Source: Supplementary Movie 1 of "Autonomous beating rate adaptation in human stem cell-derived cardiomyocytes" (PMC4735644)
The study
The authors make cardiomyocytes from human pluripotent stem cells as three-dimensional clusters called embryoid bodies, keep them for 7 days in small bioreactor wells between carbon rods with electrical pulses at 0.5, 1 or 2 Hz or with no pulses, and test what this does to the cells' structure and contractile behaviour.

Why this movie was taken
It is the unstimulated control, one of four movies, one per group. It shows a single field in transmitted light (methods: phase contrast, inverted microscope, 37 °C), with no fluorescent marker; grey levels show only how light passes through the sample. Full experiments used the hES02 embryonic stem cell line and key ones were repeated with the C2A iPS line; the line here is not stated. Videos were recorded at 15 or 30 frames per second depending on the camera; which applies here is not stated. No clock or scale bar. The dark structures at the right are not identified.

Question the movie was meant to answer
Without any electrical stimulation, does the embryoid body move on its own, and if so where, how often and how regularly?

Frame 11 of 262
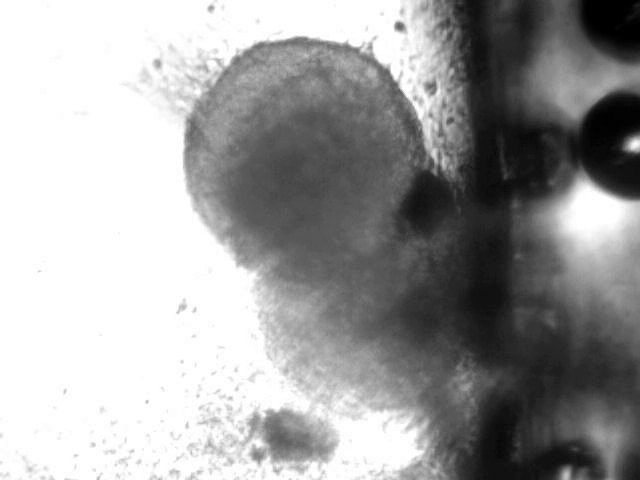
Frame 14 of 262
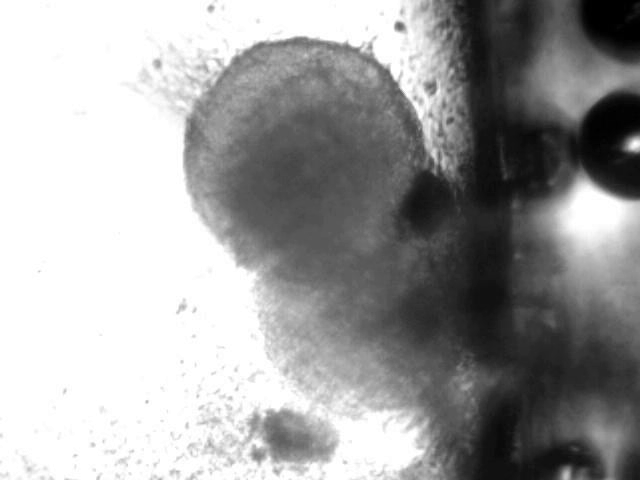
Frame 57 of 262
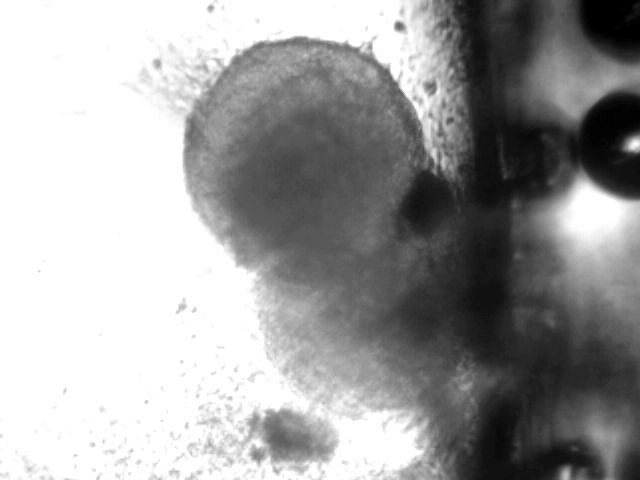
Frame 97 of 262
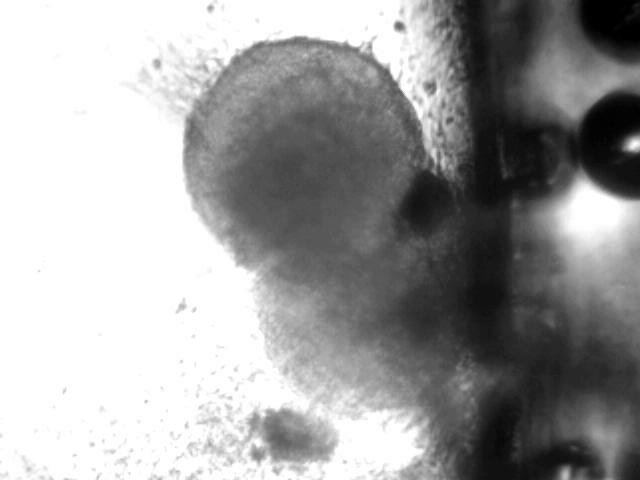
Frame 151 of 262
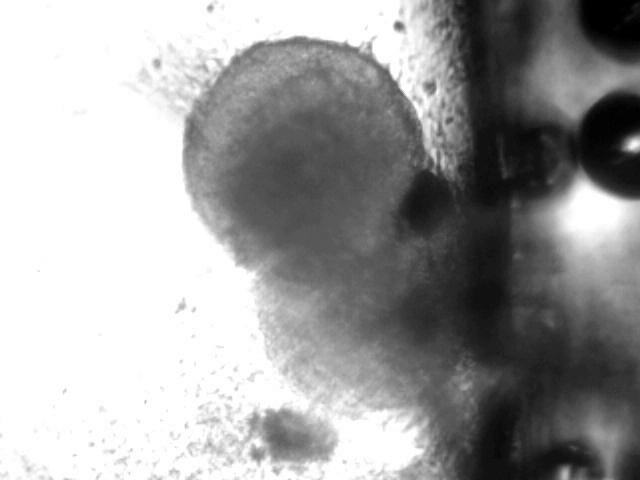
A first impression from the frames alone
Streak jerks come in a repeating long-short-short pattern locked to the large lower-mass contraction. The onsets in the notes (10, 19, 30, 43, 52, 60; 89, 101, 110, 119, 133, 142, 153, 166, 175, 183, 197, 206, 213, 225) are not evenly spaced. The interval after the jerk that precedes a large contraction is 12 to 14 frames (30-43, 89-101, 119-133, 153-166, 183-197, 213-225). The next is about 9, and the one after that 7 to 11. A steady fast pacemaker with one-way 3:1 block, as the summary guesses, predicts nearly even intervals of about 10. The grouping suggests that the large contraction delays or resets the jerk source, electrically or by mechanical loading, or that the source reaches the streak through a Wenckebach-like exit block, which in known hearts gives shortening intervals followed by a pause. The third jerk could also be the first part of the large contraction rather than an independent event. The large contractions occur well after the previous one has visibly relaxed, so the two failed jerks are not explained by tissue that is still contracted. Jerk timing is from the notes, with no list for frames 61 to 88 or after 225, and the mechanism is inference.

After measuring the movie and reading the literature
Three small twitches precede each big heartbeat
In one unpaced cluster of human stem cell-derived heart cells, a small patch twitches three times before each large contraction of the surrounding mass, in all 8 complete cycles filmed, and the next twitch then comes late; why it comes late was not tested directly.

The lower mass of this one unpaced embryoid body carries two linked movements: a small patch that twitches, and a large contraction of the whole mass. I tracked 25 twitches and eight large contractions. All 8 complete cycles have three twitches, then the large contraction about 3.3 frames after the third, then a long gap. All 8 long gaps exceed all 16 other intervals. The first reader's grouping is therefore confirmed, including the frames it had no notes for. The patch is wider than the streak, and the 'long, short, shorter' order holds in only 4 of 8 groups.

The third twitch is an ordinary one: its motion field matches the first two and differs from the large contraction's. The large contraction keeps closer time with it than an unrelated rhythm would (p = 0.003). Triggering is the simplest reading, but a shared source, or a slow second pacemaker brought to threshold, would look alike.

Why is the next twitch late? The direct test of a reset by the large contraction was undecided: the next twitch follows the large contraction no more tightly than it follows the third twitch (SD 0.92 against 0.99; slope 0.68, interval -0.50 to 1.66). An apparent improvement after dropping two cycles was the best of 28 possible choices, so I withdraw it. A visible fourth twitch is excluded in all 8 cycles by adding real twitches to the record; one without movement is not. Wenckebach block fits imperfectly, since 2 of 8 groups lengthen where they should shorten, but it stays open. Coupling with reset or delay remains my best guess, at about 45%.

A further lead: the second short interval, 7 to 11 frames, follows the timing of the bottom cell layer in the shape of a phase response curve, but the test is weak (p = 0.02 to 0.24).

None of the 3 other movies shows the pattern, with one embryoid body each. The paper plots two 'independently beating areas' in Fig. 2a, and its frequency, strain and calcium figures show no groups. Phase resetting and integer-ratio locking in human stem cell-derived spheroids are published (PMC12900431), so this is a new spontaneous case of a known kind. Its practical point is modest: one frequency per embryoid body would miss the four rhythms seen here. Voltage imaging with and without blebbistatin would settle the mechanism.

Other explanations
1. Two mutually coupled pacemakers in 3:1 lock: the mass has its own roughly 30-frame clock, brought to threshold by a late jerk, and delays the patch. For: L period fairly steady (SD 1.1 of 30.7), and it needs no very long refractory period. Against: nothing decisive. About 25%.
2. Steady hidden clock with Wenckebach exit block (4:3, 7.7 frames). For: J2-J3 shortens in 4 of 8 groups, the pause is under twice the shortest interval in 7 of 8, and vector strength on this grid is 0.45, near the best found (0.51 at 10.25). Against: J2-J3 is about 2 frames longer in 2 of 8 groups. Weaker evidence against than I first wrote. About 15%.
3. J3 and L driven by a third, unseen source, or J3 already part of L's activation. Motion fields differ but L's origin could not be resolved in 1-2 frames. About 10%.
4. Visible hidden fourth jerk: excluded in 8 of 8 cycles at L+0 to L+7. About 2%; an electrically silent-in-motion one belongs to rival 2.
5. Cross-talk or codec: rejected. Lobe 13.4 and bottom layer 11.2 frames do not fit; template correlation 0.00 and -0.30; no near-zero frame differences. About 3%.

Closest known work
Nearest: PMC12900431 (opened, passages). It measures phase response curves of human iPSC-cardiomyocyte spheroids with light pulses, finds N:M locking, and models parasystole with conduction delay into and out of a focus. Same: a human stem cell-derived pacemaker shifted by an outside beat, integer-ratio rhythms. Left as new: a spontaneous 3:1 grouped pattern inside one unpaced embryoid body, seen as motion; not the principle.
PMC8313529 (opened, passages): iPSC cardiac spheroid pairs synchronise through mechanical contact alone. Same: makes stretch coupling a real option. Differs: compression, synchrony without groups.
PMC4700458 (opened, passages): optical mapping of hESC-cardiomyocyte clusters with episodic and unstable beating; no local block in the passages read.
Not opened, abstract only: PMC12905712 (sinoatrial Wenckebach) and PMC6981137 (human sinus node conduction failure).

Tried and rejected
Withdrawn from my first draft: L to J1 looked much tighter than J3 to J1 (0.37 against 0.70) after dropping two cycles, but that pair is the most favourable of all 28 possible pairs (ratio 0.53; median 0.93, range 0.53-1.20), so it is not evidence. Also narrowed: 'J2-J3 longer in 4 of 8' counted two differences within timing error; the sound count is 2 of 8.
Went against the reading: J3-to-L latency does not clearly lengthen after short J2-J3 (r = -0.43, p = 0.28), so decremental conduction is unproven; J2-J3 does not predict J3-J1 (r = 0.11); shifted-train test of the bottom-layer effect p = 0.24.
Also tried: global PCA mixes sources and tile-wise translation was too noisy; looped-video test negative; jerks do not shift the bottom layer (p = 0.98); L's starting site unresolved. Frame rate 15 or 30 per second left open, so L is about 0.49 or 0.98 Hz.

